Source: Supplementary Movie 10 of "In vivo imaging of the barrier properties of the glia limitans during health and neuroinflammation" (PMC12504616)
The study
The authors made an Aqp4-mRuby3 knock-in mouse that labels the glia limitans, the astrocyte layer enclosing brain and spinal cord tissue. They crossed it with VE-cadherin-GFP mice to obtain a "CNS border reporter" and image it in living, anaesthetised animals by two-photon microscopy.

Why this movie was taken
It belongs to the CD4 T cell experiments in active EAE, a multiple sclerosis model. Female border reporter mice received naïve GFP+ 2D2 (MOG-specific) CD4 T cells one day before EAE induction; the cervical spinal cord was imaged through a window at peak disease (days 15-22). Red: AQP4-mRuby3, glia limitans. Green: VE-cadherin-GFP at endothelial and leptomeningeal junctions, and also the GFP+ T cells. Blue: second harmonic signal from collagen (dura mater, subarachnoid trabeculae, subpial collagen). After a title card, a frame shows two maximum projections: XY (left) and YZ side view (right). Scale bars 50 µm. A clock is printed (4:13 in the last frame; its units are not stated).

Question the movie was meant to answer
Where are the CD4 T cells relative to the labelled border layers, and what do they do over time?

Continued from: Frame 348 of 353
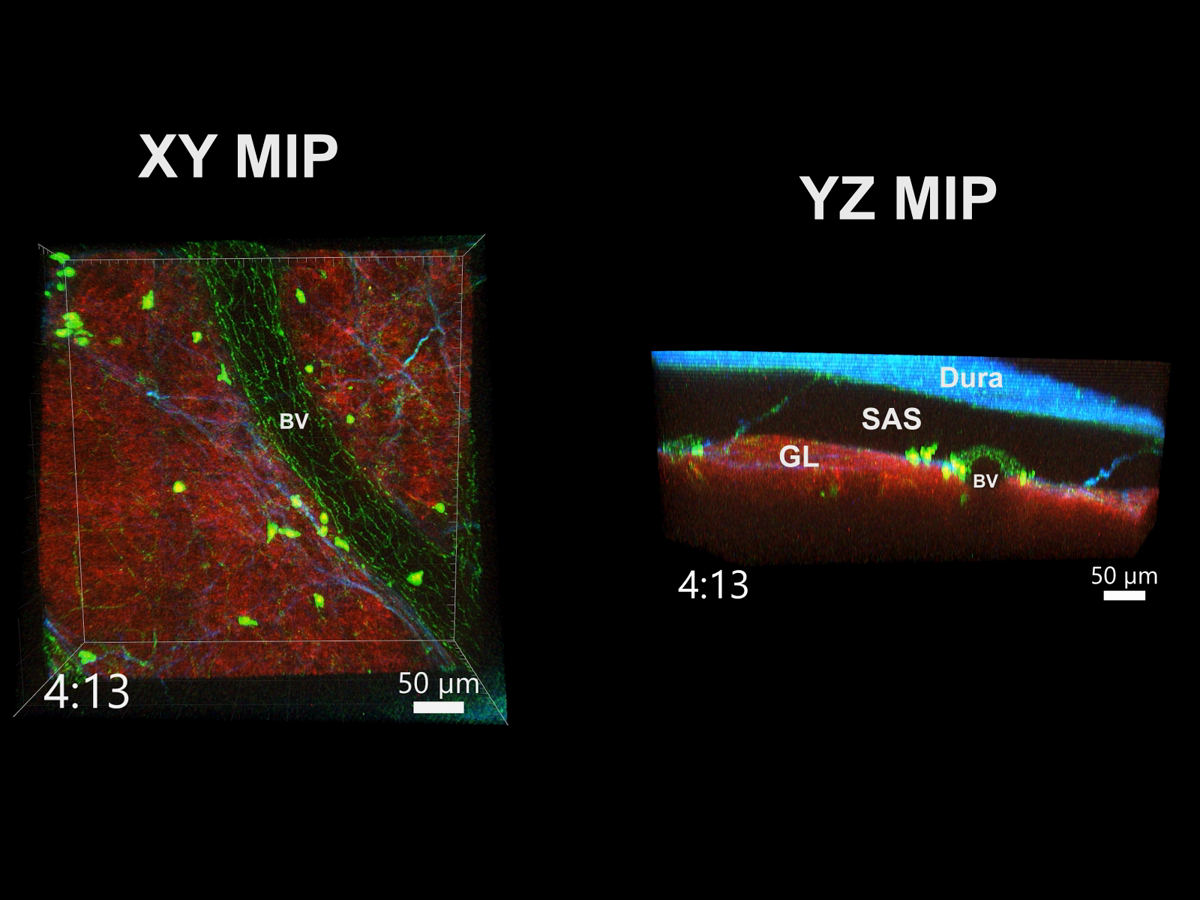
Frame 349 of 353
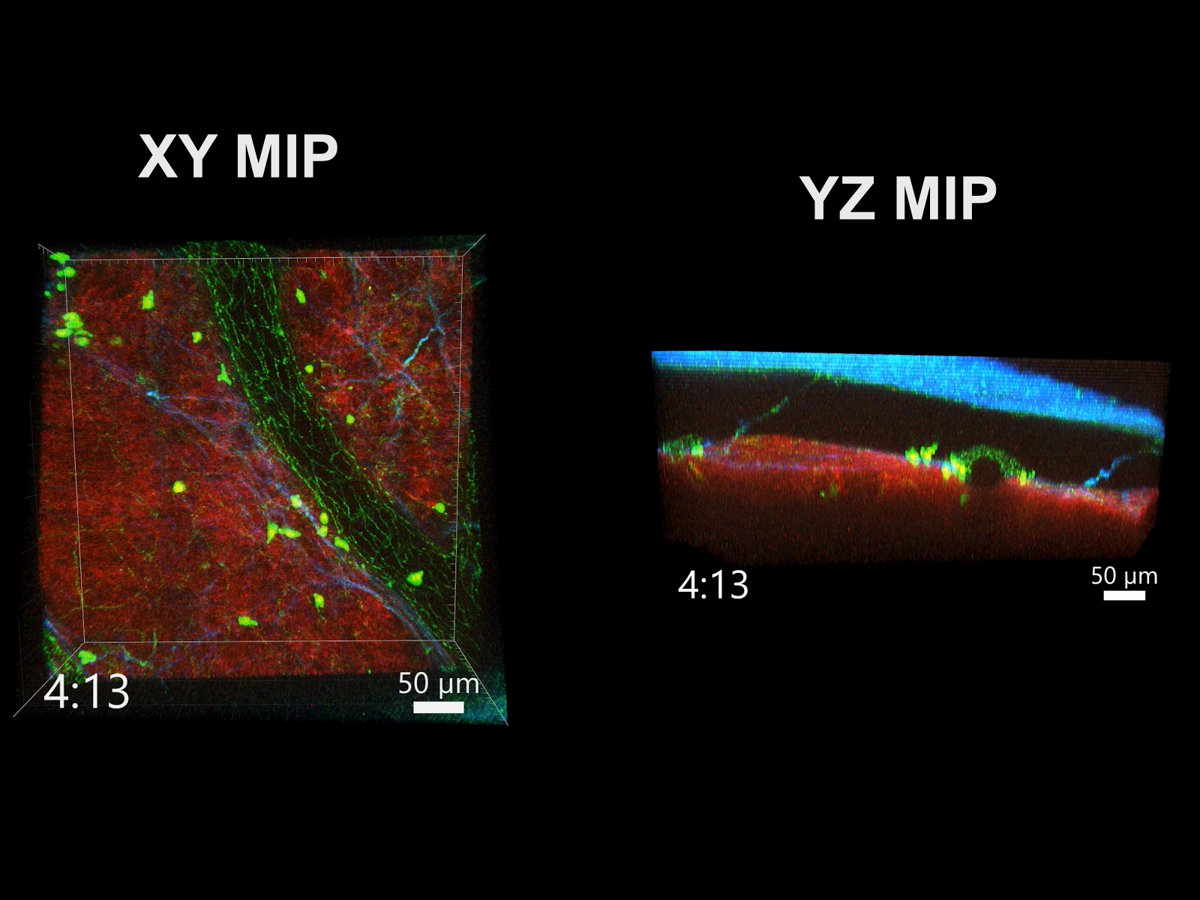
The 2D2 cells show no further movement or crossing: the clock stays at 4:13, and every GFP+ body keeps its outline, so this is the same moment of their behaviour. Only the anatomical labels have gone, uncovering subarachnoid space with no T cells floating in it and an uninterrupted VE-cadherin network over the vein.

The vein's interior is dark in the side view, with no T cell resolved there. AQP4-mRuby3 also fades directly beneath it, probably because blood absorbs and scatters the light rather than because the glia limitans has opened, so T cells under the vein could be missed.

The GFP patches in the cord are the best candidates for T cells past the border, because they have changed place and brightness between volumes while neighbouring vessel-like streaks stayed fixed. Their compartment is still unproven. A collagen line runs below the upper edge of the AQP4-mRuby3 layer, so the cord surface is probably curved or tilted, and projection exaggerates depth. The patches away from the vein nevertheless lie about 30 µm or more below that line too; a perivascular sleeve remains as possible as the parenchyma.

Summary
At peak EAE, the cord surface acts as a layered border where most T cells collect and patrol. AQP4-mRuby3 endfeet form its inner limit; pia, vessels, collagen and CSF lie above.

At 0:00, about twenty compact GFP+ bodies, probably 2D2 cells, already lay on this surface and beside a large vessel, probably a vein, while the subarachnoid space was nearly empty. The tissue was recorded only five times, changing at 1:04, 2:08, 3:12 and just before 4:13; the still periods between were held volumes, not arrest. Per step, the typical cell moved about 5 µm, a quarter to a third moved 10-27 µm and others hardly moved. Such behaviour fits adhesion and crawling with pauses, perhaps at antigen-presenting cells. One cell appeared over the vein's roof at 3:12 and was gone by 4:13. Two vessel-like streaks dipping into the cord stayed fixed, while dim GFP patches beneath AQP4 shifted. Minutes and seconds are the likely clock units: they give speeds near the 4-6 µm per minute reported for myelin-specific T cells in this space [PMC6813462; PMC10151683].

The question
Partly answered. Most GFP+ T cells seen from the side lie on or straddle the upper edge of the AQP4-mRuby3 layer, and many crawl there with pauses. Frames 150 and 198 show their location; frames 200, 250, 300 and 348 show movement. No cell can be followed through the glia limitans.

A few cells may already be beyond it. GFP patches beneath AQP4 move by roughly 25 µm overall and brighten by 4:13, which fixed vessel junctions would not do. Five volumes, axial blur, a tilted surface and a side view showing only some of the cells leave their compartment unproven, and GFP is shared with junctions. Nor does the movie show whether cells bind antigen-presenting cells.

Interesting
First, a GFP+ body near the volume's edge becomes a larger cluster by 2:08 and resolves into several bodies by 4:13. This could be a site of antigen presentation or T cell arrival. I am moderately sure of the change, unsure of its cause. Labelled antigen-presenting cells, a T cell calcium reporter and MHC II blockade would test it.

Second, one cell seems to travel about 60 µm toward the vein's collagen-rich flank between 0:00 and 4:13, in steps of about 15 µm, passing over a fixed vessel-like streak without following it inward, while a niche cell and some far from collagen barely move. Attraction and local retention are possible, but identity across sparse volumes is uncertain. Faster imaging with photoconverted T cells, then chemokine receptor or integrin blockade, would test this.

Third, GFP patches beneath AQP4 shift from volume to volume, clearest at 4:13. They are probably T cells in the cord or in perivascular sleeves; confidence is moderate for motile cells, low for the compartment. T cells in a separate colour, a luminal dye and single optical sections, followed by staining for laminin and AQP4, could decide.

